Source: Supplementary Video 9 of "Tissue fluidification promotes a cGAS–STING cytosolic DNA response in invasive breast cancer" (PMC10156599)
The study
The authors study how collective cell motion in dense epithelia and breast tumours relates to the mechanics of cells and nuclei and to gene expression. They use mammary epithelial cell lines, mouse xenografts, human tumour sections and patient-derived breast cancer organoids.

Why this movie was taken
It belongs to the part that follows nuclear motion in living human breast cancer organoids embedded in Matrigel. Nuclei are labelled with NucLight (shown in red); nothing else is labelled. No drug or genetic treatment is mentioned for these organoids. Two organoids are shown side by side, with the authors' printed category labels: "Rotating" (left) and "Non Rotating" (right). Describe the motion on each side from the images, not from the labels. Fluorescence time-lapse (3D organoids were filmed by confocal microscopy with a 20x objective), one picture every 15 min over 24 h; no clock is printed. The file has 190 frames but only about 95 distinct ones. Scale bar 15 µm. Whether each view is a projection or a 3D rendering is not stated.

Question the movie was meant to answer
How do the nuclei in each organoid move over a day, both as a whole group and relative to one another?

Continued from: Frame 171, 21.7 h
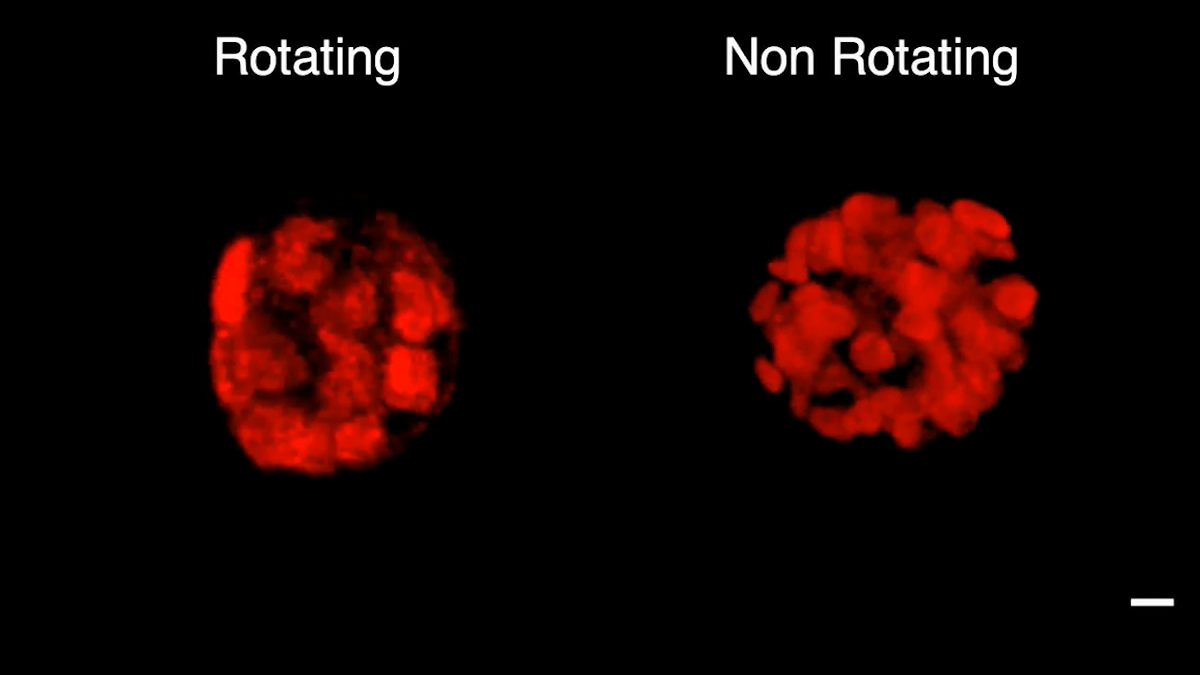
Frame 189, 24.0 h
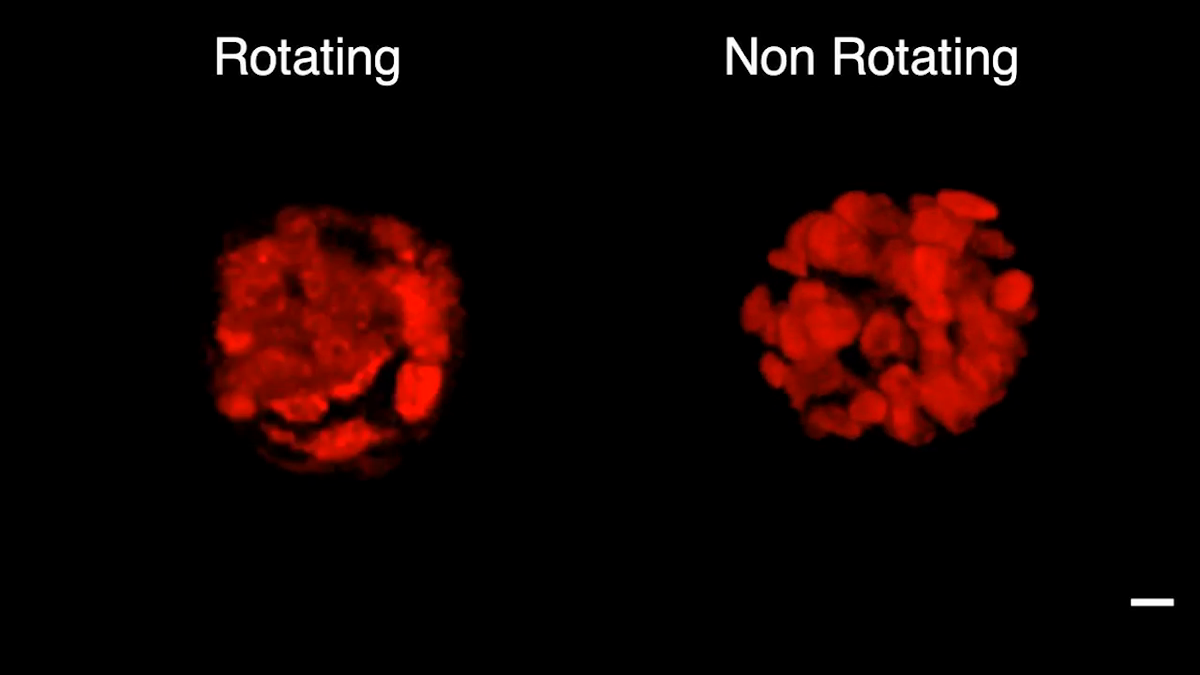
The left organoid's cells show no net clockwise turn for the rest of the movie, but they have not stopped moving. Until about 22.5 h the left-flank nuclei still climb by 7–8 µm and the elongated one rounds up, so its earlier narrowing was reversible. From then until 23.6 h the left- and right-rim nuclei stay nearly in place, and the upper pair shifts back leftward. Dim, speckled nuclei meanwhile fill the middle, and by 24.0 h they form a broad mass split by a dark cleft from thin nuclei along the bottom. An axis lying in the image plane best explains a quiet rim with a changing centre: in the authors' companion 3D measurement the ball keeps turning at roughly 25–30° per hour, about half its earlier speed, with almost none of it about the viewing axis. Inner cells packing together could add to the mass, since overlap in depth hides their outlines.

The right organoid's cells keep their neighbours to the end. The central nucleus shifts about 6 µm and nearby gaps widen slightly. Over the day these cells adjust locally without turning together, whereas the left organoid's cells turn as a group about a wandering axis, with some slippage possible.

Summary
Both organoids are balls of tumour epithelial cells that can crawl on Matrigel and on one another, while junctions probably pass forces between neighbours. Only nuclei are seen, so traction and coupling are inferred. In the left organoid, cells moved quickly from the first hours, but with little net turn around the line of sight. A shared clockwise turn began at about 5.4 h, peaked at 50–75° per hour around 7 h, ran at about 20–60° until 11 h and about 25–35° until 14 h. It dipped to about 10° near 15.3 h, recovered to 30–40° around 16 h, then ran near 20° until it stopped at about 20.5 h. A dim outer crescent mostly lagged behind. The authors' companion 3D video includes an organoid whose turn about the viewing axis matches this one in timing and rate all day, so it is almost certainly the same. It turns throughout, mostly at 30–60° and briefly over 70° per hour, about a tilted, wandering axis. The dip near 15.3 h was thus mainly the axis swinging, while the late stop combines a swing with a real slowing to about half speed. In the right organoid, cells shifted only a few µm per hour without a shared turn and mostly kept their neighbours, while gaps between nuclei opened and closed. Over the day it nevertheless became looser and wider.

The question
The movie answers the group part well. Left nuclei circulate, with a clockwise turn shared around the rim for most of 5.4–20.2 h that adds up to roughly one and a quarter turns; in 3D the total is about three turns. Right nuclei show no sustained turn, changing bearing by less than about 10° over the day, and the bright nucleus of the right-edge pair stays near its place as its partner becomes hidden. Relative motion is less certain. On the right it is slow and local, about 5 µm per nucleus over the day beyond the common drift. On the left, cells bunched, separated and crossed the visible face, and unequal speeds at 12.8 and 19.1 h suggest slippage, but a tilted axis, overlap and changing depth could mimic it. Neighbour exchange cannot be measured without following single nuclei in three dimensions. One organoid of each kind cannot show what causes the difference.

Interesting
1. The left organoid's turn persists all day while its axis wanders, so its clockwise part appears, dips and stops. Cells may keep their traction aligned with one another but not anchored to any direction in the gel. In human mammary organoids, alveoli also turn persistently, and blocking E-cadherin stops collective migration in their branches (PMC10903482). The persistence is fairly certain, what steers the axis is not. Imaging actin or polarity in 3D, with E-cadherin blocking or mild myosin inhibition, would test this.

2. The dim crescent mostly stays outside the turn, seen across a dark gap at 17.6 h. It could be flattened living cells, dead cells or residual label against which the inner cells move. I am moderately sure it is separate, unsure what it is. Membrane, viability and laminin labels would identify it.

3. The right organoid widens from about 82 to 97 µm while its height hardly changes, as left-edge nuclei move outward and gaps open. Its cells may be loosening adhesion, spreading into the gel or enlarging a lumen. The widening is fairly certain, the mechanism a guess. E-cadherin and membrane imaging, with matrix-displacement measurements, would test it.

